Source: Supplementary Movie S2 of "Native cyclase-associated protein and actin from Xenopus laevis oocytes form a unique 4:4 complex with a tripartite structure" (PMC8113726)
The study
Cyclase-associated protein (CAP) binds actin and regulates actin filament turnover. The authors purify the native complex of Xenopus CAP1 (XCAP1) and actin from Xenopus laevis oocyte extracts, measure its mass, and image single complexes in solution by high-speed atomic force microscopy (HS-AFM).

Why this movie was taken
It is part of the basic description of the complex on a bare mica surface in buffer, with no actin added. No cells or fluorescent labels are present; brightness reports height above the surface. The upper and lower panels show the same scan with height scales of 0–9 nm and 0–4.5 nm. The scan area is 80 × 64 nm (64 × 48 pixels), 66 ms per frame (about 15 fps). The printed clock runs from 0.07 to 10.69 s.

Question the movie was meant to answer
What shape does a single complex have on mica, and do the heights and spacing of its parts change or stay constant over time?

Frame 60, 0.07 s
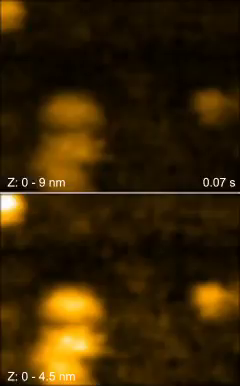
CAP recycles actin. In general, its N-terminal half oligomerises and carries a helical-folded domain that works with cofilin at filament pointed ends to speed disassembly. Its C-terminal CARP domain dimerises and, with the WH2 region, binds ADP-G-actin and promotes exchange to ATP. Native Xenopus CAP1 is purified with actin at 4:4, and each CARP dimer reversibly binds two actin monomers (PMC12363965). This movie is labelled XCAP1 complex, not XCAP1-actin complex, so the particle may carry no actin. Height helps to judge this: in the companion movie of the actin-bearing complex, scanned the same way, parts rise to about 7 nm.

At the start, the likely complex lies flat on the mica as a row of globular parts. One rounded lobe is separated by a shallow cleft from a second, irregular mass that continues into what may be a third lobe, cut off by the scan edge. The two clear peaks sit roughly 13 nm apart and stand only about 3–3.5 nm above the mica, so neither looks like an actin-loaded arm. Tip broadening inflates the lobes' widths, so heights and peak spacing are the safer measures. Two smaller particles lie apart, one about 5 nm tall and one lower; they could be fragments, free protein or parts of other complexes. Domain identity cannot be assigned from one frame.

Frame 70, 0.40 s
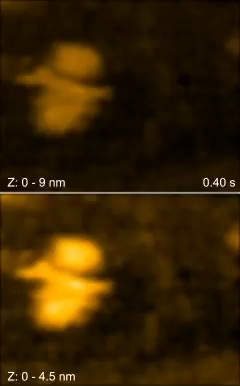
The complex holds together while its middle part moves rapidly between two outer lobes. With the whole particle in view, the suspected third lobe is confirmed, so the earlier 13 nm spacing was between an outer lobe and the middle. The outer peaks lie roughly 17–22 nm apart. The middle mass juts to one side, then the other, becomes compact, and now spreads both ways as thin streaks. Such streaks are expected if a part shifts between scan lines, so it probably moves faster than one 66 ms frame.

Peak heights flicker around 3 nm above the mica and none of the three parts drops out or rises toward the 7 nm of actin-loaded arms, so the complex probably carries no actin on its arms here. In other work, two lateral arms of the XCAP1 tetramer are assigned to CARP dimers (PMC12363965). A plausible guess is therefore that the outer lobes are empty CARP dimers, joined by flexible linkers to an N-terminal core of four helical-folded domains that swings. Tip force could also push a loosely held part.

The complex's roughly 16 nm displacement is largely shared by the neighbouring particles, so much of it is probably scan drift.

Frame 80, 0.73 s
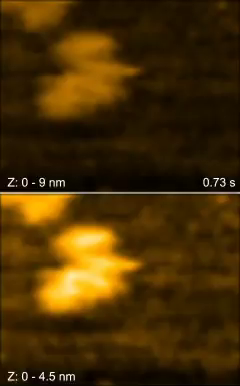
The complex keeps its three-part layout while its middle part changes sides, as expected of domains tethered by flexible linkers. The middle sits as a compact, rounded lobe on one side of the long axis at 0.46 s, juts out on the other by 0.59 s, and is back on the first at 0.66–0.73 s. A lobe drawn intact must hold still for roughly 10–20 ms, given about 1.4 ms per scan line, so the motion probably consists of brief pauses and faster jumps, which leave the thin streaks. Thermal swinging of the helical-folded domains would fit, but the streaks lie along the fast scan direction, so pushing by the tip remains possible.

The outer lobes stay about 17–20 nm apart and persist throughout. Brighter ridges at 0.73 s are within the frame-to-frame height flicker and are not evidence of actin gain or loss.

A neighbouring particle enters at 0.66 s while the complex barely shifts, so it is probably diffusing on the mica. A gap still separates it from the complex.

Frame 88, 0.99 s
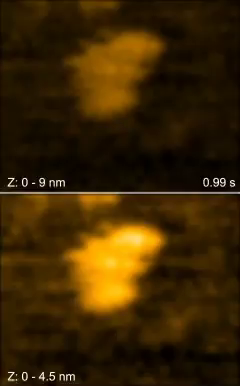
The complex keeps rearranging its middle part without changing its overall length, which suggests the central domains are loosely tethered between two sturdier end units. The outer peaks stay about 18–22 nm apart. The middle bulges to one side at 0.79 s, opening a deep notch opposite, then forms a row with the outer lobes at 0.86 s while a point projects on the far side. By 0.92–0.99 s it lies broadly against both neighbours, filling most of the clefts, with a weak peak still marking it. This looks like a change in packing, not a merger or loss of a lobe. Because it projects on both sides within one frame, the middle may contain more than one mobile domain, although a single domain moving between scan lines would look similar.

The whole complex shifts about 15 nm sideways, by sliding or drift. The neighbouring particle largely withdraws past the scan edge while the complex hardly moves in that direction, so the two are probably not bound together. The tall peaks at 0.86 s do not last, so there is still no evidence of actin release.

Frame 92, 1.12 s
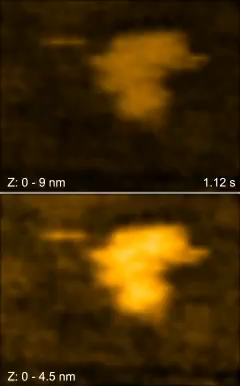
The complex folds its flexible centre to one side again while the end units stay in place, which fits domains swinging on tethers. From the packed form, the middle swings out by 1.06 s and opens a deep notch on the opposite side. The notch persists at 1.12 s, when the adjoining outer lobe broadens and sends out a thin projection. That projection and a point on the middle's far side occupy roughly the same few scan lines, nearly 40 nm apart. One domain would have to cross that span repeatedly within milliseconds, so this strengthens the case for at least two mobile parts, although tip dragging remains possible.

The outer peaks stay about 17–20 nm apart, and no lasting height loss suggests actin release.

The complex shifts about 6 nm while the edge particle moves the opposite way by 1.06 s, so shared drift alone cannot explain the motion; at least one is sliding on the mica. The detached streak at 1.12 s is probably a mobile particle caught briefly, of unknown identity.

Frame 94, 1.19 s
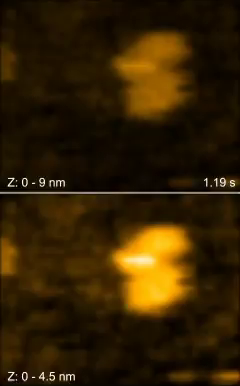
The complex pulls back into a narrower form, so the projection seen at 1.12 s was a brief excursion of a tethered part, not a lasting change of structure. By 1.19 s the adjoining outer lobe has lost that projection, the middle reaches less far to its side, and the opposite notch is partly filled. The far outer lobe now looks broader, with ragged edges toward the notch, so a mobile part has probably folded against it.

The middle also carries a bright strip confined to a few scan lines, reaching only about 3.7 nm above the mica against roughly 3 nm for its neighbours. It lasts only a few milliseconds, so a domain probably lifted slightly or lay partly over another, although a tip or feedback jump would look similar. A rise of well under 1 nm is far short of an actin-loaded arm. The outer peaks remain about 16–18 nm apart and keep similar heights, so the end units still look stable.

The isolated streak is gone and a separate particle shows at the scan edge, possibly the same one, but its path was not captured.

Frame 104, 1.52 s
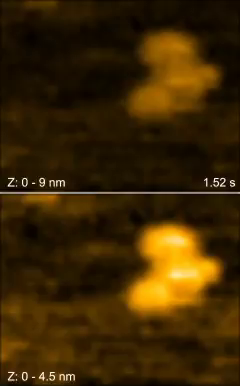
The complex again flips its centre from one side of its long axis to the other while the end units hold their places, the clearest sign so far that this motion is internal. The middle lies on the original side through 1.25 s, crosses by 1.32 s, is back by 1.39–1.45 s, packed against both neighbours, and crosses again by 1.52 s. Each crossing carries its main mass roughly 12 nm within one frame, while the outer lobes shift by only a few nanometres and stay about 17–20 nm apart, so drift or sliding cannot account for it.

Swings in both directions suggest thermal motion on flexible tethers rather than steady one-way pushing, though tip contact may trigger some jumps. At 1.52 s the middle is a ridge with a projecting tip and a low shoulder beside one outer lobe, consistent with several domains.

Tall spots appear at different places in successive frames, so they are brief and show no lasting actin gain or loss.

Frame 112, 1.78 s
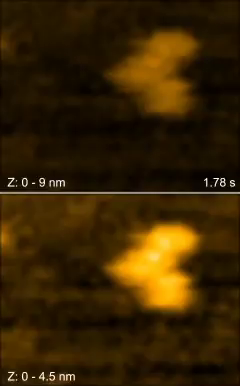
The complex now flips its centre back and forth almost every frame, as expected of domains that meet little barrier between the two sides. The middle stays out on one side through 1.58 s, spreads broadly on the other by 1.65 s, returns by 1.72 s and crosses again by 1.78 s. Its tip reaches roughly 20 nm from the long axis on either side, slightly inflated by the probe, so the same tethers probably set its reach both ways. It adjoins mainly one outer lobe at 1.72 s, then merges with the other at 1.78 s, so neither contact looks permanent.

The outer peaks stay about 16–20 nm apart. One outer lobe shifts roughly 5 nm opposite to the final swing while the other barely moves, so the earlier picture of end units holding their places needs softening: the ends can also pivot or slip on the mica. Their brightness only flickers, giving no sign of actin loss. Brief streaks beside the complex at 1.58 s probably come from a passing mobile particle.

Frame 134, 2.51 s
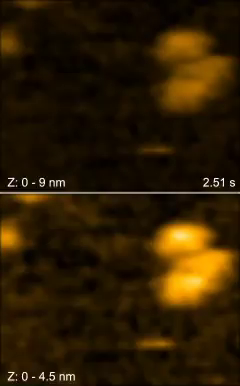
The complex keeps swinging its centre across the long axis, now with a packed, in-line form recurring along the way, as expected if the tethered domains can fold back between the end units and swing out again. From one side at 1.78 s the middle packs into a row with ragged edges on both sides (1.91 s), bulges to the other side (1.98 s), is back by 2.05–2.11 s, packs again (2.24 s), reappears on the first side (2.38 s), and lies opposite at 2.51 s. Packing therefore need not lead to a crossing.

The middle leans on the same outer lobe at 2.11 and 2.51 s, on opposite sides, with a narrow cleft from the other lobe; in between, at 2.44 s, it leans on the other lobe and the cleft is on the opposite end. So contacts are traded within a few frames, and neither dictates which side the middle takes. At 2.31 s thin points project on both flanks, again suggesting several domains, or one moving during the scan.

The outer peaks remain about 16–18 nm apart, though their alignment tilts. The tall peaks at 1.98 s do not last, so actin loss or gain is still unsupported. Neighbouring streaks are probably mobile particles; none visibly binds.

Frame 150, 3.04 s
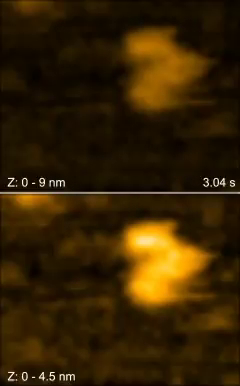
The complex now keeps its flexible centre on one side, a longer stay than the near frame-by-frame crossings before. The middle lies on that side in every frame from 2.51 to 3.04 s, though crossings faster than a frame could be missed. This softens the earlier idea of little barrier between sides: the domains probably stick at times to the mica or an end unit, or the run is partly chance.

The tethered part still rearranges there. It packs against both outer lobes at 2.64 s, parts from one by 2.77 s while reaching outward, sits compactly beside the other at 2.84 s, and bridges both again from 2.90 s into a zigzag at 3.04 s. Contacts thus change without a crossing. For much of this stay the centre's tip meets the edge of the scan, so its full reach cannot be judged.

The outer peaks stay roughly 15–17 nm apart. A tall patch at 2.84–2.90 s fades, so actin gain or loss remains unsupported. In the last frame the complex shifts back by about 6–10 nm after the edge particle leaves view the same way, so drift may contribute.

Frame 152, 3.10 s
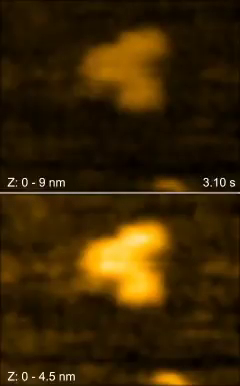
The complex ends its long one-sided stay by throwing its centre across the long axis within a single frame, so the hold was a temporary pause and the tethers stayed free to swing. The middle's main mass moves roughly 17–19 nm and leaves an open cleft on the side it vacated, turning the zigzag into a near mirror-image wedge. The outer lobes move about 3–4 nm the same way and stay about 15–16 nm apart, so sliding or drift accounts for only a small part of the swing.

The middle bridges both outer lobes before and after, so touching both does not lock it in place; these contacts are probably weak and reversible. Its tip again reaches about 20 nm from the axis, supporting a fixed tether length. It is drawn whole in both frames, so it probably crossed while the probe was scanning elsewhere, which favours thermal motion, though a push at its edge remains possible.

Taller patches remain within the flicker, giving no evidence of actin gain or loss.

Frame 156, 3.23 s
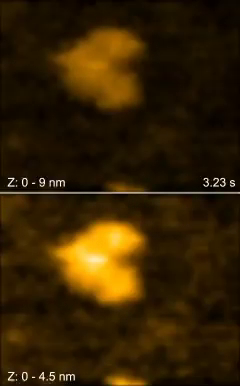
The complex swings its centre across the long axis and back again in two successive frames, making three crossings in about 0.2 s with the one at 3.10 s. Fast flipping has followed the half-second pause, so whatever held the middle on one side was probably a weak, reversible contact; a random run of stays and crossings could look the same.

At 3.17 s the middle forms a wedge on the opposite side, and by 3.23 s it has returned, each time leaving a notch between the end units on the side it vacated. Its narrow tip again reaches about 20 nm from the axis both ways, supporting a fixed tether length. The tip spans only a few scan lines, so it may be a briefly extended domain or one pulled by the probe.

The outer peaks stay about 16–18 nm apart while drifting roughly 8 nm the same way as the edge particle, so shared drift probably contributes. The tall strip on the middle at 3.23 s is within the flicker and says nothing about actin.

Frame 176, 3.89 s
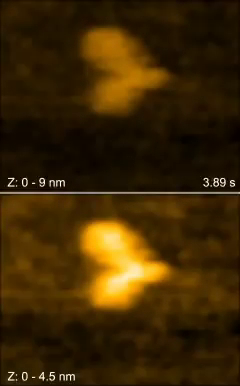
The complex carries its centre across the long axis at two different paces, as expected if tethered domains sometimes linger between the end units and sometimes swing straight past. From one side at 3.23 s, the middle packs in line at 3.30 s with spikes on both flanks, spreads raggedly to the other side by 3.43 s and settles into a wedge there by 3.56 s. It is back across in one frame by 3.63 s, stays on that side at 3.76 s and lies opposite again at 3.89 s. The spikes on several scan lines suggest that the in-line form noted earlier may partly be a blur of fast switching rather than a distinct state.

At 3.89 s a narrow projection extends beyond the middle's peak, again about 20 nm from the axis, so one domain probably reaches farther than the rest. The outer peaks stay about 16–18 nm apart, and no part is lasting lower, so actin loss remains unsupported. The thin streak at one end unit at 3.63 s could be a tethered part or a passing particle.

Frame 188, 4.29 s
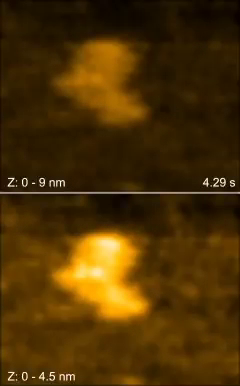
The complex keeps switching its tethered centre across the long axis, quickly in some crossings and through a crowded state in another. The middle crosses by 3.96 s, linking both end units, then at 4.03 s stays on that side against one of them, with a shallow cleft from the other, as the whole complex shifts about 4 nm along its axis. It packs between the end units at 4.09–4.16 s, swings fully opposite by 4.22 s and returns within one frame by 4.29 s.

In that last crossing its main mass moves about 14 nm while the end units shift by less than about 2 nm, strong evidence for internal motion rather than drift.

At 4.09 s narrow streaks on opposite flanks end about 30 nm apart but only a few scan lines (roughly 5 ms) apart. Two mobile domains would explain this, though one fast domain, or tip dragging, could too. The packed form is therefore probably partly blurred motion.

The outer peaks stay roughly 15–19 nm apart, and the brief tall spots give no evidence of actin loss or gain.

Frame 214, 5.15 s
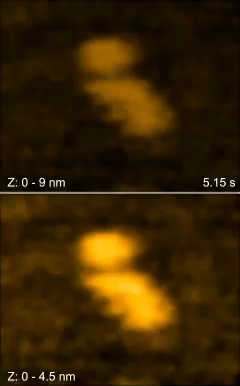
The complex stretches while its centre stops crossing from side to side, so the end units are not held at a rigid distance and the two changes probably go together. The outer peaks go from roughly 19 nm apart at 4.29–4.42 s to about 21–23 nm from 4.55 s and about 24 nm at 5.15 s. One end unit barely moves while the other slips up to about 10 nm, mostly sideways, probably drawing out slack in the flexible linkers.

No full crossing follows the one at 4.29 s. The middle straddles the axis with ragged points at 4.42–4.55 s. At 4.69 s it forms a slanting bar about 30 nm across, which fits two domains pointing opposite ways, though one domain moving during the scan could look similar. It lies clearly on one side at 4.82 s, spreads raggedly at 5.02 s, then by 5.15 s joins the displaced end unit, leaving a deep cleft from the other. The tether across that cleft is probably too thin or mobile to resolve; separation is not established.

The lobes look dim at 5.15 s, but so does the surrounding mica, and they still stand close to 3 nm above it, so actin loss remains unsupported.

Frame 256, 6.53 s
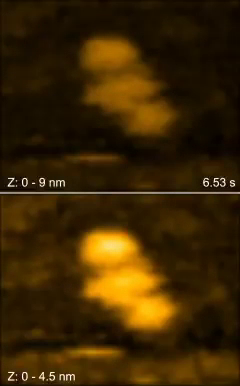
The complex stays in its stretched form, so the lengthening was not a momentary slip: the outer peaks lie about 23–26 nm apart throughout, against 15–20 nm for most of the first four seconds. The end units have probably settled at new spots on the mica, with the flexible linkers accommodating the change.

The centre remains mobile, but its swing has become one-sided. In every frame of this interval its main mass lies near the axis or up to about 7 nm off it on the same side, and it never crosses fully to the other. It spreads raggedly at 5.35 s, slants toward the displaced end unit at 5.61 s, rounds up at 5.81 s, slants again at 6.27 s, and by 6.53 s sits midway, about 12–13 nm from each end. Tauter tethers could stop the crossings; a shifted axis, because one end has moved, or sticking to the mica could also contribute.

The deep cleft closes by 5.35 s, and a low bridge spans it at 6.27 s, supporting continued tethering. The end units regain brightness, and the middle's tall patch at 5.81 s fades, so actin gain or loss remains unsupported. The isolated streak at 6.53 s is probably a passing particle.

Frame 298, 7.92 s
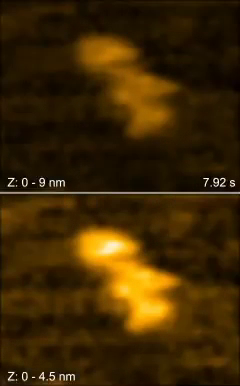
The complex keeps its stretched form, its outer peaks still about 24–28 nm apart, while its centre switches contacts between the two end units. The middle leans on the displaced end unit at 6.73 s, joins the other by 7.19 s across a narrow cleft from the first, forms a separate lobe between them at 7.66 s, and by 7.92 s is back against the displaced unit with only a low bridge to the other. The contacts therefore look weak and reversible.

The swing stays one-sided. At 7.00 s the middle's mass lies about 7–8 nm off-axis and a point reaches nearly 18 nm, as far as before the stretch, but on the opposite side only a shorter projection appears, at 7.92 s, and the main mass does not cross.

A separate particle meets the stationary end unit more than once: it lies close beside it at 7.33 s and is out of view by 7.39 s, then a particle, perhaps the same one, returns and merges with the unit's outer edge at 7.52–7.59 s, sits beside it at 7.66 s, draws off by 7.72 s and has left by 7.92 s. The complex barely moves and its end unit gains no height, so this is probably a brief touch during diffusion; tip broadening could close a real gap, and no lasting binding is seen. Tall patches at 7.46 and 7.92 s are within the flicker, so actin gain or loss remains unsupported.

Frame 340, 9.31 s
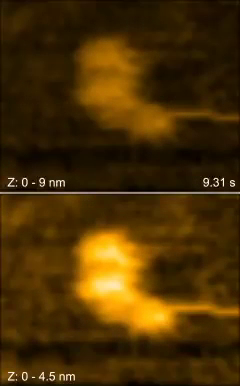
The complex keeps its stretched form while its centre trades contacts, and full crossings of the long axis remain absent. The outer peaks stay about 23–28 nm apart. The middle spreads to both sides at 8.12 s, bulges to one by 8.58 s while resting against the displaced end unit, leans slightly the opposite way at 8.91–8.98 s, with its mass only about 2 nm past the axis, and by 9.04 s joins the stationary unit with points on both flanks. At 9.31 s it is well out on the usual side again and links both ends, bending the complex into an arc, with its edge about 16 nm off the axis.

At 8.78 s the centre is briefly drawn out into a slanting band with a thin streak running to the scan edge, while the displaced unit reaches its tallest, nearly 4 nm above the mica, and is back to normal one frame later. A tethered part swept outward, a passing particle or a tip disturbance could all do this; the height is far below that of an actin-loaded arm. At 8.84 s the middle sends out two fingers on the same side, separated by a narrow gap. Two domains would fit, but so would one that withdrew and returned during the scan.

The long streak beside the displaced unit at 9.31 s follows the scan line and runs to the scan edge, so it is more likely a passing particle or feedback error than an unravelled linker. Height changes show no lasting pattern, so actin gain or loss remains unsupported.

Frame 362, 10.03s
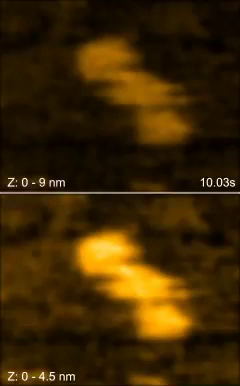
The complex stretches a little further while its centre swings less far to the side, as expected if lengthening takes up some of the slack in the tethers. The outer peaks stay about 25–27 nm apart through 9.64 s, then lie roughly 30 nm apart from 9.70 s. The already displaced end unit slips outward a few nanometres while the other holds its place, so uneven grip on the mica probably drives the lengthening.

The arc straightens by 9.44 s, with the middle a compact lobe in line. The middle broadens at 9.50 s, bulges a few nanometres off-axis with ragged flanks at 9.64 s, then rejoins the stationary unit by 9.77 s. A low shelf bridges the cleft to the displaced unit at 9.90 s, supporting continued tethering.

At 9.97 s the complex shows four lobes for a single frame: an extra rounded lobe lies beside the stationary unit, about 17 nm to the side at its edge, while a middle lobe is still present. It is absent in the frames before and after. A domain of the centre that swung out separately would explain it and would favour several mobile domains, but a passing particle could look the same. At 10.03 s, opposite points of the middle span about 30 nm within a few scan lines, which has the same two readings: two domains, or one moving during the scan.

Tall patches come and go, so actin gain or loss remains unsupported.

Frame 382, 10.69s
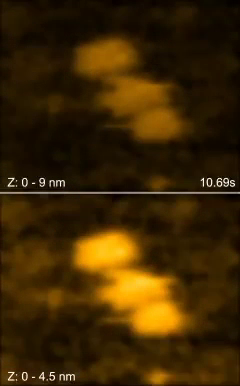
The complex moves its centre from one end unit to the other and shortens slightly, so the extra length was no fixed endpoint. The middle parts from the stationary unit at 10.10 s, rejoins it by 10.23 s with a projection about 13 nm off the axis, and packs against it through 10.43 s, its mass about 4 nm off the axis. By 10.56 s all three parts form a ragged row, and at 10.69 s the middle rests on the displaced unit, a narrow cleft now separating it from the stationary one. The displaced unit slips back a few nanometres from 10.36 s, taking the outer spacing from about 30 to 27–28 nm, while the stationary unit holds its place.

Over the movie, the complex keeps two persistent end units and a mobile, probably multi-domain centre. End spacing rises from 15–20 to 27–30 nm, and the centre's full crossings of the axis, about twenty in the first 4.3 s, are not seen again after the stretch begins. All three parts stay near 3 nm high and never approach the 7 nm of actin-loaded arms, so the complex probably remains actin-free throughout. Domain identities remain a guess.

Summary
CAP recycles actin: in general, its N-terminal half helps cofilin disassemble filaments, and its C-terminal half binds ADP-actin and promotes exchange to ATP. The complex shows three linked lobes, clearly all in view by 0.40 s: two persistent end units and a flexible centre. My guess, following the arm assignment for native XCAP1 (PMC12363965), is that CARP dimers form the ends and helical-folded domains form the centre. All lobes stand about 3 nm above the mica, against about 7 nm for the tall parts in the companion movie of the actin-bearing complex, so the ends are probably actin-free.

Until about 4.3 s the ends mostly stay 15–20 nm apart while the centre crosses the long axis about twenty times, often within one frame. It pauses on one side for about 0.5 s, then crosses at 3.10 s and back and forth by 3.23 s. The last full crossing is at 4.29 s. From 4.55 s one end unit slips outward and the complex lengthens, reaching about 24 nm at 5.15 s and 30 nm near 9.8 s, then 27–28 nm at 10.69 s. The centre then stays near the axis or on one side, still trading contacts with both ends. No lobe is lastingly lost, and passing particles touch an end unit only briefly (7.52–7.66 s).

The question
The movie answers most of it for this one complex. The shape is clear: an elongated, three-lobed complex that bends into a wedge with the centre at its apex (3.10 s), packs compactly (1.19 s) or lies nearly straight (10.69 s). Spacing is not constant: the ends separate from 15–20 to 27–30 nm, and the centre changes its distance from each (5.15 s, 10.69 s). Heights are nearly constant: the end units average about 3 nm with flicker of a few tenths, and brief peaks stay at or below about 4 nm (1.19, 8.78 s). The displaced end reads about 0.2 nm lower after the stretch, which losing overlap with its neighbour or a new contact with the mica could explain; it is far smaller than the several nanometres between arms with and without actin. One complex over 10.7 s cannot show whether this behaviour is typical or which domain is which, and actin is judged only from height.

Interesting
First, the full crossings stop within about 0.3 s of the start of the lengthening, and neither change reverses. The linkers may hold spare length that lets CAP reach separated actin targets and that lets the centre swing while it is slack. The timing is fairly certain; the cause is not, since mica grip could move the end unit, and adsorption to mica can disturb this complex (PMC12363965). Linker-shortened mutants and another surface would test this.

Second, the centre sends out opposite points spanning about 30 nm within a few scan lines (4.09, 10.03 s), and a fourth lobe appears for one frame (9.97 s). It may contain several independently moving domains, perhaps helping it find filament ends. I am moderately sure, because one domain moving during the scan, or a passing particle, could look similar. Faster imaging, lower tip force and domain deletions would help.

Third, the centre alternates rapid crossings with a roughly 0.5 s stay and changes partners repeatedly. Weak contacts between the N-terminal domains and the end units could regulate handover of actin. Confidence is low, since chance or sticking to mica could explain it. Dwell times from many complexes, with and without actin, at varied salt and with contact mutants, would test this.

